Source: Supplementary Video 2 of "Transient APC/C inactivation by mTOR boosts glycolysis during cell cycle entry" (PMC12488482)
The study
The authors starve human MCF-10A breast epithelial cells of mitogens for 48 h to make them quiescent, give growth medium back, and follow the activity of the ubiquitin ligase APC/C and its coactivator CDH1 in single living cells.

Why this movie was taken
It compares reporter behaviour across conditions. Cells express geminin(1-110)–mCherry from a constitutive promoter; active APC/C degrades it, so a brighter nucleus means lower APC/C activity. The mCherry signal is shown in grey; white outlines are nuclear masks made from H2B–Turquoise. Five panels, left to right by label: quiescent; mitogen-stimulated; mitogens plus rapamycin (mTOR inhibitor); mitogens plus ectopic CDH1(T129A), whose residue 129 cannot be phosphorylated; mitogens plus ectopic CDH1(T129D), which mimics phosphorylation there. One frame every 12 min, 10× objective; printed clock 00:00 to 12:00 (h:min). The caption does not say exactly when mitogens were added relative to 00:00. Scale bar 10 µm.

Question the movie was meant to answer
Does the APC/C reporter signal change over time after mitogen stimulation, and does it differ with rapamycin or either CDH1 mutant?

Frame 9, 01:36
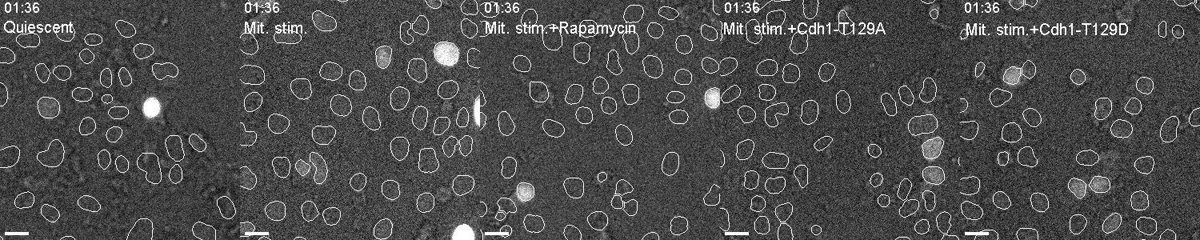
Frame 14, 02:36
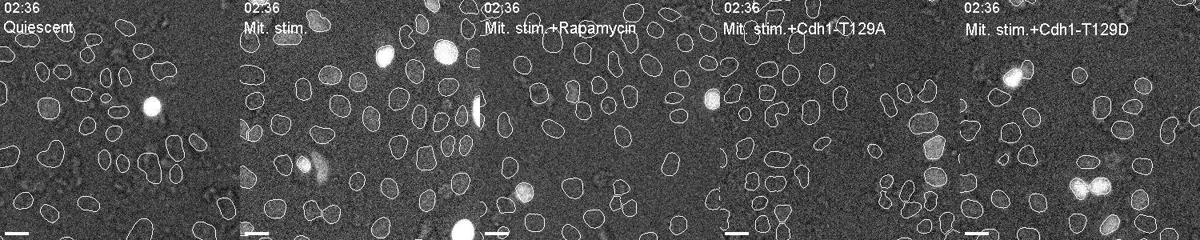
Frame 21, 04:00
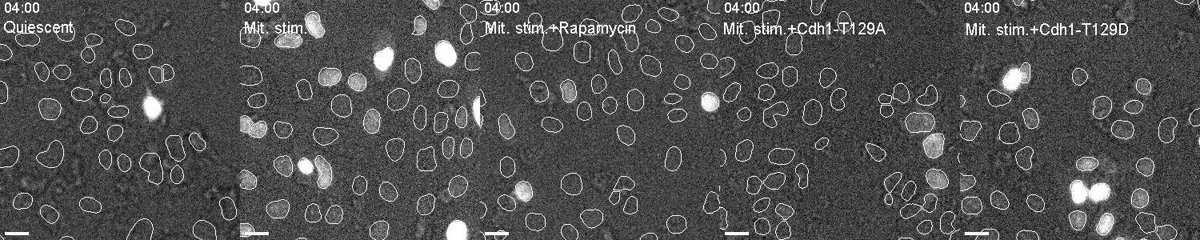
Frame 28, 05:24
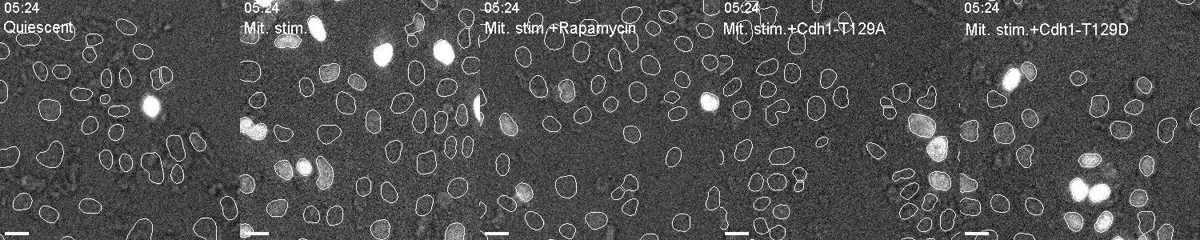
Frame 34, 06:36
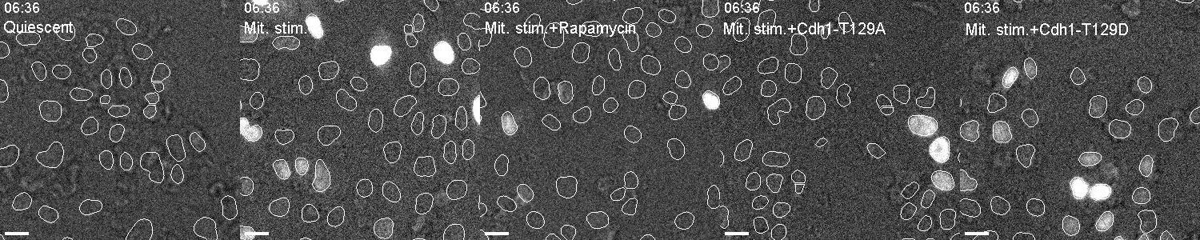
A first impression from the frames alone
The same cell loses, regains and again loses APC/C activity without dividing. Seen: about half of mitogen-only nuclei gain geminin-mCherry by 03:12. Most lose it between 04:24 and 09:24 without dividing, and at least two of these rise again by 12:00. Very bright cells in the same field hold signal while dim ones fade, so bleaching or focus drift does not explain the fall. Known: APC/C-CDH1 inactivation is usually treated as switch-like and locked by EMI1. Inference: mitogens may cause an early reversible dip in APC/C activity, reset by a phosphatase or signal adaptation, before a second EMI1/CDK-backed loss. A passing burst in reporter translation when growth medium returns is the main rival explanation, because mTOR also drives translation and rapamycin would block that burst.

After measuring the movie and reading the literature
Growth signals briefly switch off APC/C, then again
After starved breast cells are given growth medium back, many nuclei briefly accumulate a protein normally destroyed by APC/C and clear it within hours without dividing, and a few accumulate it again by 12 hours, which is the main result the source paper already reports.

The observation is real, and it is the paper's headline result. What these movies cannot test comes first: they carry no synthesis control, CDK2, EMI1 or S-phase marker, so mechanism rests on the paper's own experiments.

In the mitogen-only panel the share of nuclei above 20 grey levels over background climbs from 0.05 at 00:00 to 0.50 at 03:00 and drops to 0.29 by 05:00; rapamycin stays at 0.08 or less. Of 27 tracked nuclei that began dim, 18 rose, 16 of these lost over half, and 5 rose again; 0 of 30 quiescent nuclei rose.

Both named cells hold up. Cell A peaks at 92 at 04:24, falls to 11 at 08:00 and reaches 113 at 12:00. All 61 frames show one outlined nucleus and no division. Its partner peaks equally and stays dark. The left-edge cell goes from 84 to 13 to 141, though it touches the border. The five tracked re-risers are weaker, ending at 19-33, and one is marginal. Bleaching cannot make a nucleus fall and then re-brighten; the first reader's bright-cell argument is weaker, since those cells are clipped.

The pattern repeats in both other movies. Video 1 plots it through to division. In Video 3, 17 of 17 mitogen tracks rise and fall; of nine flagged re-rises I keep four after inspection. With phosphatase inhibitor 29 of 31 rise and one falls.

The proposed interpretation matches the published model: transient CDH1 phosphorylation and APC/C dissociation, a first pulse independent of EMI1 and CDKs, and a later CDK2/EMI1 switch.

Measurements against a simple reading: phosphomimetic T129D cells still lost signal in 14 of 17 risers, which the authors attribute to endogenous CDH1 and address by knocking it down. In T129A, 4 of 18 still rose. Phosphorylation changes are small, measured with a pan-antibody. Translation is higher at 4 h than in quiescence and lower with T129A, so the synthesis-burst rival keeps some weight. The authors answer it with roughly constant MG132 slopes at 1-5 h. I found no degradation-resistant reporter in the passages read. That the second rise in these cells is G1/S is my inference.

The nearest other paper opened, PMC7576148, shows reversible APC/C inactivation in CDK4/6-inhibited cells, a CDK2-driven situation. Nothing is left as new. Whether the first pulse predicts the second cannot be tested with so few cells in 12 hours.

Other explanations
1. Burst of reporter synthesis via mTOR-driven translation (about 9%). For: rapamycin would block it; nascent-protein OPP signal is higher at 4 h of mitogen than in quiescence, and lower with T129A (ED Fig. 9k,l). Against: after MG132 at 1-5 h the accumulation slopes stay roughly constant, offered by the authors against this rival; CDH1 binds core APC/C less at 1-4 h. The decisive test, a degradation-resistant reporter from the same promoter, cannot be run here and I found none in the passages read. 2. Bleaching, focus or display scaling (<1%): A falls and re-brightens while B stays dark; quiescent 0 of 30. 3. Track swap (<1% for A, all 61 frames seen; about 5% for the edge cell; higher for some Video 3 tracks, where 5 of 9 flagged re-rises were discarded). 4. Mitosis as cause of the fall (<1% for A; not seen in the others at the frames viewed).

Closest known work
PMC12488482 (opened; source paper): same cells, reporter, movie and conclusion; nothing is left as new. PMC7576148 (opened, passages) is the nearest other paper opened: APC/C-CDH1 inactivation is reversible for hours in CDK4/6-inhibited cells until it coincides with Rb inactivation and depends on EMI1. Same: a reversible APC/C off state. Differs: CDK2-driven near G1/S and revealed by CDK1/2 inhibitor or stress, not a spontaneous mTOR pulse at G0 exit. PMC4802413, PMC5983510, PMC4943722 (not opened; abstracts): switch-like entry, a stress-return model, and a biosensor with inactivation after Start; none mentions an early pulse in the abstract. No earlier report of the pulse was found in five searches, which cover open-access abstracts only.

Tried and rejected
Automated tracking missed cell A and lost the left-edge cell after frame 19, so both were measured by hand. Abrupt drops from saturated tracks were excluded as division, death or swap candidates. Bright-cell argument against bleaching rejected (clipped). My first Video 3 count of 9 re-rises was cut to 4 clean ones after inspection. First-pulse versus second-rise correlation not attempted: too few cells.

